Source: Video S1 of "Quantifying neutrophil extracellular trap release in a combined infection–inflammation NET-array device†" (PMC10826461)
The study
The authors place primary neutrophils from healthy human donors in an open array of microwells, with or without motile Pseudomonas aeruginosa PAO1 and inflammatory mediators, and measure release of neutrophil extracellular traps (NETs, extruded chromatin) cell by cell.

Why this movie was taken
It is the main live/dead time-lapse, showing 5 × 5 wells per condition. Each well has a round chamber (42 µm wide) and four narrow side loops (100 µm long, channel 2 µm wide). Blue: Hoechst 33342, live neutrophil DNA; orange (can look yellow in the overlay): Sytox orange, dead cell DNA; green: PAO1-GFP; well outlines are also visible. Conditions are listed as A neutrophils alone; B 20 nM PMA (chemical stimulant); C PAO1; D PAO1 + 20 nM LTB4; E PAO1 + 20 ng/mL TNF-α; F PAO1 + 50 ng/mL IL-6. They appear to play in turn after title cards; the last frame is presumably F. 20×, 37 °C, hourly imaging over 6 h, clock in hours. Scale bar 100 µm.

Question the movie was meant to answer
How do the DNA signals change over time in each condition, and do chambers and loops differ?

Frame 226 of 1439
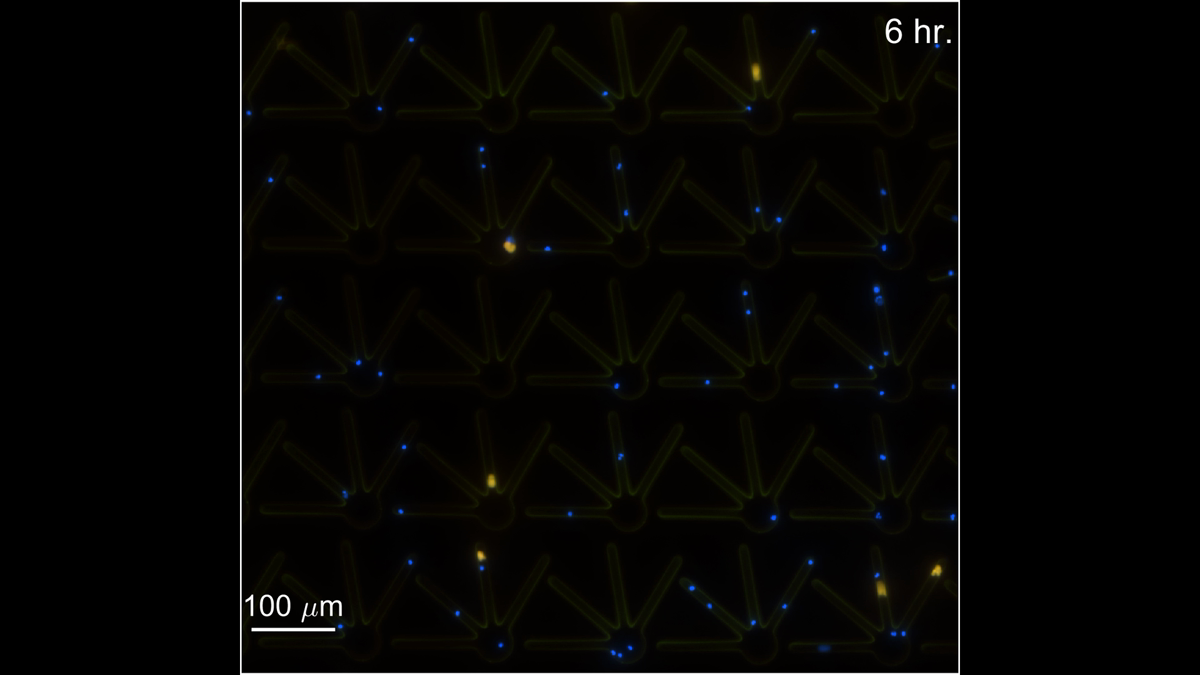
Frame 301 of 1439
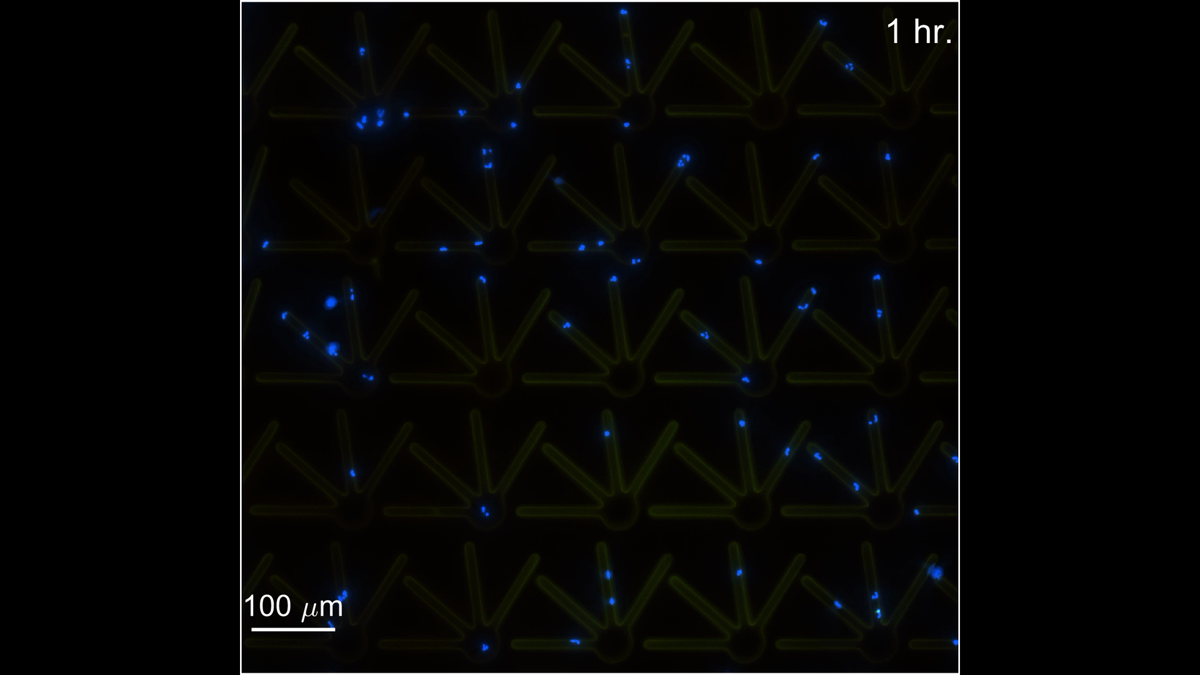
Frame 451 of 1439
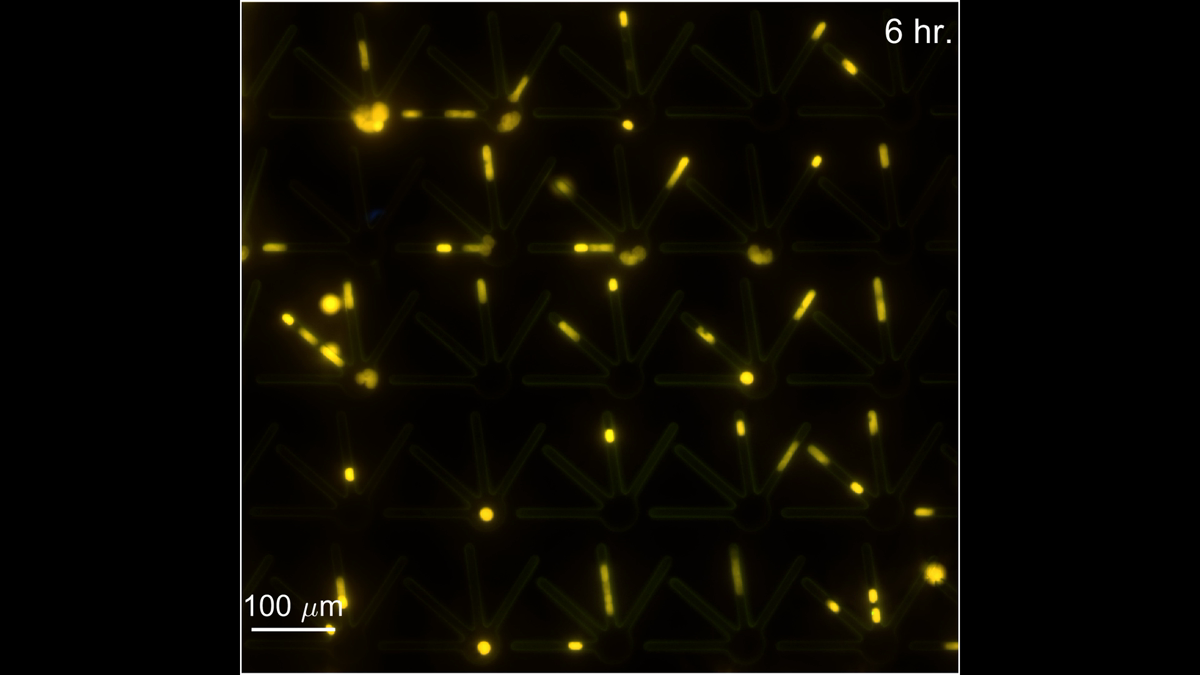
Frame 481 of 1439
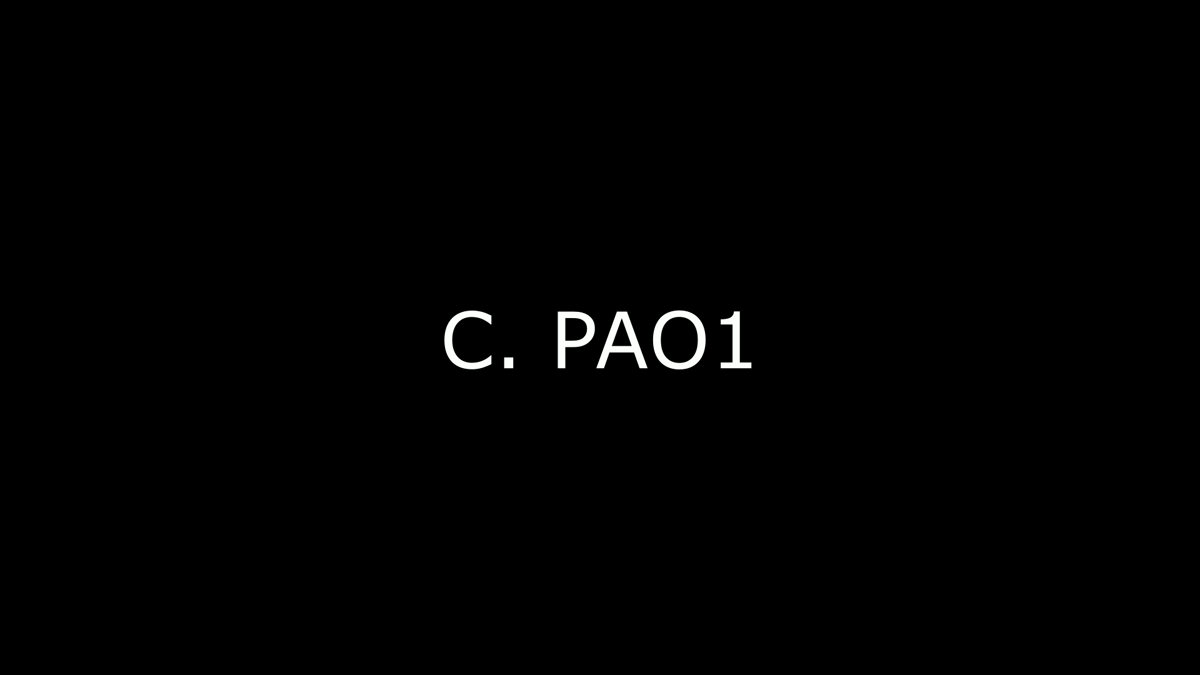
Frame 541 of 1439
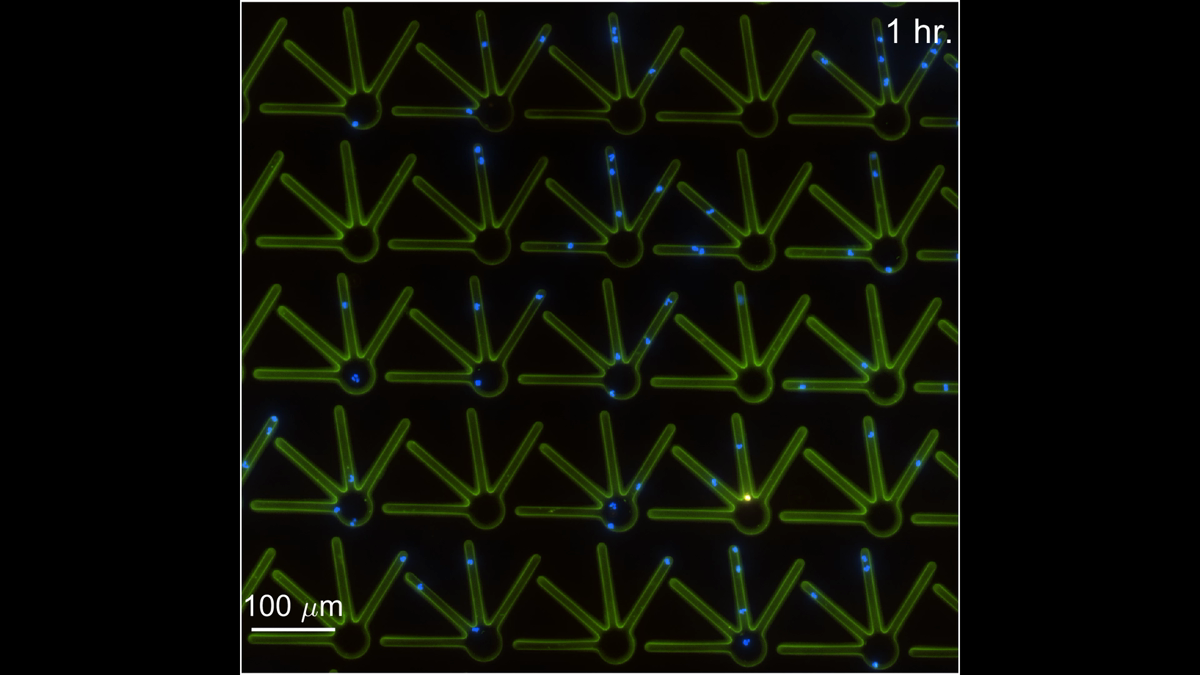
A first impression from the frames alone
Delayed second step: ruptured nuclei stay compact for hours, then expand. Seen: the chamber cell is a compact, two-lobed Sytox-positive spot from 3 to 5 h, then becomes a wider, dimmer, lobed cloud at 6 h. A nearby loop cell also lengthens late. Most other PMA rods keep nearly constant length after they appear. Known: PMA NETosis is usually described as decondensation first and rupture second. Inference: in some cells membrane failure precedes full chromatin expansion by two hours or more, so Sytox onset and NET release are separate events. A single Sytox threshold would mistime or miss these late expanders.

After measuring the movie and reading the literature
A few dye-positive neutrophils spread DNA later
In one PMA-treated field, about 5 of 60 neutrophil objects took up a dead-cell DNA dye, kept nearly the same outline for one to two hourly images, and then spread their DNA further while most neighbours stayed unchanged.

What could not be tested comes first: this movie has no membrane or nuclear envelope label, no z-stack, no raw unclipped data and only one image per hour. The cause of any late spreading is therefore open.

A neutrophil making a trap is expected to swell its chromatin, lose its membrane barrier and spill DNA. The first reader noticed a PMA-treated chamber cell that was dye-positive at 3 h, held its shape to 5 h and then spread. The pixels bear this out: half-maximum area 160, 163, 145, then 239 px, with the peak falling from display ceiling to 194. Loop cells also lengthen late, one from 16.6 to 22.9 µm and another from 23.2 to 31.0 µm between 4 and 5 h, without widening. In all, 5 of 60 PMA objects show a hold and then a step, and only the chamber cell (1 of 60) is flat over two hourly intervals. Most others barely change: median hourly area ratio 1.00-1.03.

Some measurements go the other way. At the lowest threshold the chamber cell at 6 h is no larger than at 3 h, and blur accounts for 95% of its change. A sixth cell, (348,295), grew gradually, without a hold. A field focus change is excluded, since outlines keep their sharpness. Defocus of the single cell is unlikely rather than excluded: a new, sharper lobe appears that the blurred image lacks. The loop cells are firmer, because they grow along the loop only.

The interpretation needs trimming. In the chamber cell the chromatin had swollen almost fourfold before any Sytox, so swelling came first; what is added is a pause between dye entry and further spread. I infer a remaining barrier or cohesive gel, but passive loosening of a corpse would look alike. The authors' rule would not miss this cell, already above twice its live nuclear area; its final size would be understated, because Fig S2 takes area at first detection.

The paper shows this field at 1 and 6 h only (Fig 4B) and does not discuss growth after dye entry. The nearest opened paper, PMC5529471, already separates permeability from release in single cells, though with bacterial toxins; PMC10285529 makes it a stage. What remains is an hour-scale hold in a few PMA cells: a new case of a known kind.

Four of six late expanders share one well, but that well was pre-selected and two events were added by hand, so I give local coupling 8%.

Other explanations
1. Whole-field focus shift: excluded; outline sharpness constant, neighbours unchanged.
2. Defocus or movement of the single corpse in the 38 µm deep well. Chamber cell: 5 h image blurred by sigma 3.5 px leaves 4.9% unexplained, against 0.4-0.8% in still controls but 1.6-3.1% in other non-expanding objects nearby, so the margin is modest. Against defocus: a distinct new lower-right lobe and sharper lobing than the blurred image; a z-tilt of the corpse could still expose a lobe. Loop cells: 7-13% unexplained, and growth is along the axis without widening. About 12%, mainly the chamber cell.
3. A neighbour turning Sytox-positive: true for (487,161) and contributing at (371,117), both removed; no adjacent unlabelled nucleus at the target cells. About 3%.
4. Display clipping hiding earlier interior thinning: possible, but the R>60 outline did not grow before 6 h (289, 274, 249, 356 px). About 5%.
5. Passive post-mortem loosening, proteolysis or fluid motion rather than a programmed step: about 15%, not separable from the best explanation with these labels.

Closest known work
NEAREST: PMC5529471 (opened): live imaging separates Sytox+ neutrophils (35-68 µm2) from NETs (>68 µm2); with live S. aureus, permeabilisation at 30-60 min, DNA release after 90 min in part of the cells. Same: dye entry precedes release in single cells. Differs: bacterial toxins explain the early permeability; not PMA.
PMC10285529 (opened): classes 'permeabilised membrane' cells apart from NETs (2,742 vs 344 in E. coli co-culture). Differs: no per-cell hold time.
PMC6138659 (opened): PMA swelling from 56 min, maximum 82 min, rupture with release 116 min. Same swelling-first order. Differs: rupture and release are one event, end of release not defined.
PMC13012954 (opened): dye enters at initial loss of membrane integrity before DNA release; intermediate permeabilised states not classed.
PMC5423591 (opened): keyword search gave no useful passage. PMC7132277 could not be opened.
LEFT AS NEW: only the hour-scale hold in a few PMA cells, 5 of 60 in one field; not found in these passages, though only excerpts were read.

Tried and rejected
Automatic late-expansion flags in all six conditions included newly positive neighbours, scale-bar text and faint objects on bright backgrounds; those viewed in a check were discarded, E and F were not individually viewed and are not used. Equal integrated signal was rejected as proof of conserved DNA, because the display clips and defocus also conserves signal. Focus and drift tests were negative. The length of (348,295) failed because of a neighbour and was dropped. My earlier wording of a one-to-three-hour plateau in about six cells was narrowed: (348,295) has no plateau and only the chamber cell is flat over two intervals. Searches match titles and abstracts only.

